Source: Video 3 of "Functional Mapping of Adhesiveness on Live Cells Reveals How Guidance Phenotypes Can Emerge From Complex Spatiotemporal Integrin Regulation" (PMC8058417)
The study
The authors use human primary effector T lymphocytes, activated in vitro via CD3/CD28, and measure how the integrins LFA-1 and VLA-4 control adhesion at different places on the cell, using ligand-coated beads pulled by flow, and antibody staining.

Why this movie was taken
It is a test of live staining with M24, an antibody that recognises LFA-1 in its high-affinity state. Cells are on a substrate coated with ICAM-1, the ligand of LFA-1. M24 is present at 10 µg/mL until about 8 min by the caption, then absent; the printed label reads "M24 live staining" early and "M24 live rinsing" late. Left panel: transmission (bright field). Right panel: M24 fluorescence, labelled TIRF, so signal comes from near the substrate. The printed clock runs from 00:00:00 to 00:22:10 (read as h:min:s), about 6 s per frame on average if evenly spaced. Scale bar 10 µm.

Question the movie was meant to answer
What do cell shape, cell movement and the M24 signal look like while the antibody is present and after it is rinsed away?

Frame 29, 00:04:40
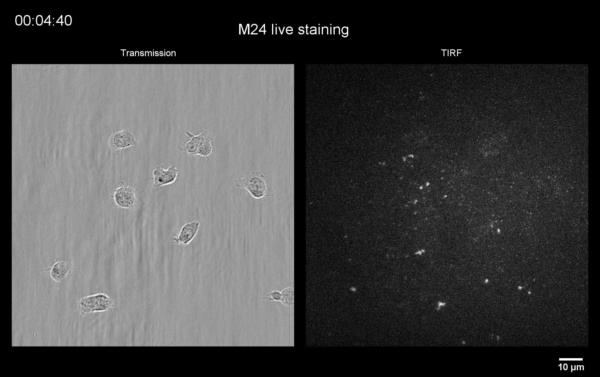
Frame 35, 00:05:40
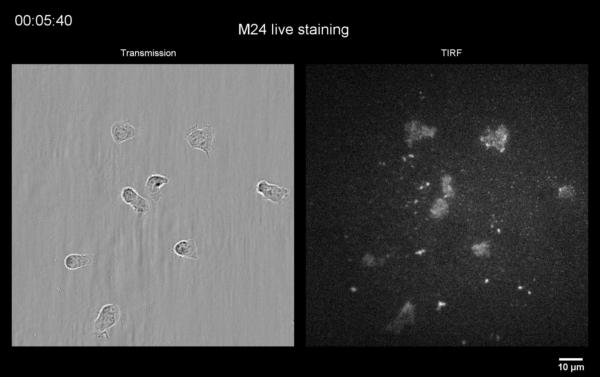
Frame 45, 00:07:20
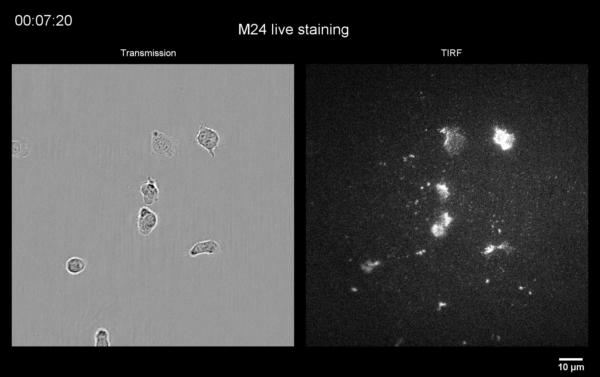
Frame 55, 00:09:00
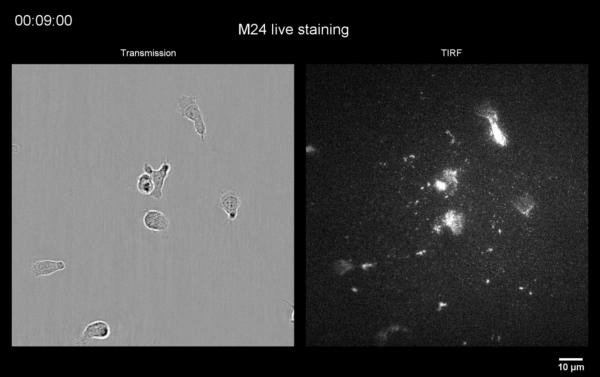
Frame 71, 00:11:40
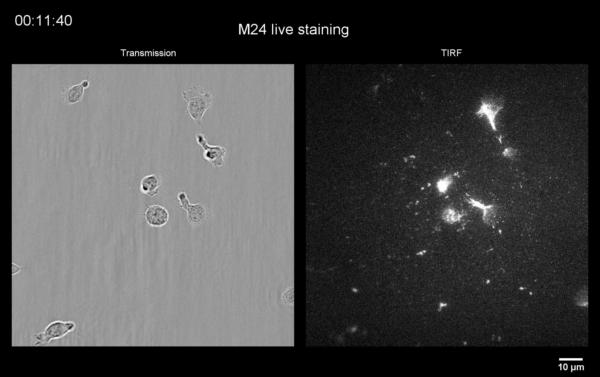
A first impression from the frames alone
M24 first outlines whole contacts, then within about 2-4 min is packed at rears, strips and trails: the probe may be remaking the pattern it reports. Seen: at first arrival (frames 31-35) the label is diffuse or grainy under nearly the whole footprint. By frames 44-55 it is compact and often at the rear, with dim fresh sheets, stretched tails and shed puncta. Established: M24 binds open LFA-1, and activation-reporting antibodies can hold integrins in the form they recognise. Inference: the earliest image may be closest to the native distribution of open LFA-1, and the later rear enrichment may be label trapped on bonds that cannot close. Rearward transport of any bound antibody is the main alternative.

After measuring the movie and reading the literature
Antibody-stained cell rears: mostly a known probe effect
An antibody that recognises open LFA-1 makes some crawling T cells end up with bright stuck rears, mainly because stained patches stay nearly fixed to the surface while the cell moves ahead, and the source paper already warns that this antibody disturbs the cells.

Tests that failed or could not be run come first. No fix-then-stain series, M24 Fab or neutral live Fab exists in these movies, so cause is untested here. My own candidate, that label orders by contact age, failed within cells: after correction for edge distance it is clear in 1 of 5 units (UL, 10/12 frames), and the middle pair is reversed in 12/12. The strong pooled trend (41 to 124) is therefore largely between cells.

A crawling T cell must make LFA-1 bonds at its front and release them at its rear. M24 recognises open LFA-1, so the worry is that it holds bonds that would otherwise close. The reader saw label go from whole contacts to packed rears within minutes.

That sequence is real in some cells only. Label arrives in frames 29-31. Two of 5 units are then nearly even; three are already compact. By frames 44-55 compaction is clear in one, UR (0.30 to 0.23), which before that mostly brightens (31 to 190 or so on its axis). A clear rear shift appears in 2 of 5, UR (to -0.41 half-lengths) and LL (to -0.24), weak in UL, absent in LR and opposite in MID. In UR it comes when the cell moves off.

Label hardly follows the body: median shift is 0.00-0.34 of body shift in 6 of 6 units (53 steps), although 4 of 10 LR steps follow it. Two of 2 spots shed by LR and LL stay where they were dropped and fade over minutes. So the bright rear is most simply a labelled patch fixed to the substrate, over which the cell has advanced. Transport rearward across the substrate is not seen.

Movie 4 has a no-antibody control, one field each: with M24, adhesion shapes are longer, more branched and slower to change (overlap 0.39 against 0.14). This supports altered release; the molecular step is inferred.

The source already makes the point. It reports rapid basal staining, then impaired uropod detachment and arrest, names the activating effect of M24, and fixed all later samples first. There, front and rear do not differ (Fig. 8F). The caption names an adherent, LFA-1-enriched uropod. Fig. 9 is a model only.

Against a purely probe-made rear: in PMC2994845 a neutral Fab shows rear-skewed LFA-1 in untreated cells, and calpain inhibition yields tails and deposits without live M24. The proposed refutation is thus partly met for total LFA-1.

Verdict: partly confirmed in a few cells of one field, known in substance from the source, low interest.

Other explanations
(1) Label simply accumulates with contact age, without altered release. For: pooled trend, UL 10/12 frames. Against: 4 of 5 units do not show it clearly and MID is reversed in 12/12 frames; Movie 4 shows altered adhesion. About 12%. (2) Bound antibody is carried rearward across the substrate. For: beads move back on swimming cells (source text). Against: median label shifts are zero or forward, 6 of 6 units. Rearward flow in the cell frame is the same thing as a fixed patch under an advancing cell and is not excluded. About 8%. (3) Natural rear bias of total LFA-1. For: a neutral, non-blocking LFA-1 Fab is rear-skewed live in untreated T cells (PMC2994845). Against: open LFA-1 in fixed-first cells is not rear-enriched (Fig. 8F). About 15% as main cause. (4) Display clipping, focus or old debris. UR has up to about 120 clipped pixels; fixed specks were subtracted or masked. About 5%.

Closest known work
Nearest: PMC8058417 (source, opened in passages): same probe, arrest, adherent LFA-1-rich uropod and fixed-first comparison; lacks the time course. PMC2994845 (opened, passages): calpain inhibition, not M24, gives elongated T cells and LFA-1 trails, seen with mAb 24 after fixation; a neutral live LFA-1 Fab is rear-skewed with and without inhibitor. Same tails and deposits, different cause, and it shows that rear skew of LFA-1 alone is not proof of a probe effect. PMC5062559 (opened, passages): m24 on fixed migrating cells correlates with integrin tension, and access of m24 to tight contacts is an issue; no live time course. PMC4136924 (opened, passages): mouse T cells, higher-affinity LFA-1 in midbody, low affinity at rear; live antibody kept very dilute to avoid blockade. PMC3153890 (opened): no relevant mAb 24 result returned. Smith et al. 2005 (cited by the source) not read; two guessed ids were not in the collection. Left as new: only the frame-by-frame timing and the near-fixed label in this one field.

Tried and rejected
Contact age as the main organiser of label: suggested by pooled data and stated in my first draft; rejected as a general claim after the within-cell, edge-corrected test, clear in 1 of 5 units and reversed in MID. Early frames 31-36 also gave negative mean rho in 4 of 6 units, and one null value was not zero (LL 0.26). Half-signal area with late frames dimmed to early brightness plus real noise: values hardly changed, so weak early signal does not create the result. Nearest-neighbour cell speed (3.3-9.1 px per 30 s) showed no clear M24 effect and the linking was unreliable; not used, but it gives no support for instant arrest. Label in all vacated pixels is near zero (mean 1-4 levels; 0-3% above 25), so deposits are sparse, not general trails. First mask caught the panel border and was replaced. Open search found no primary paper on mAb 24 blocking de-adhesion.

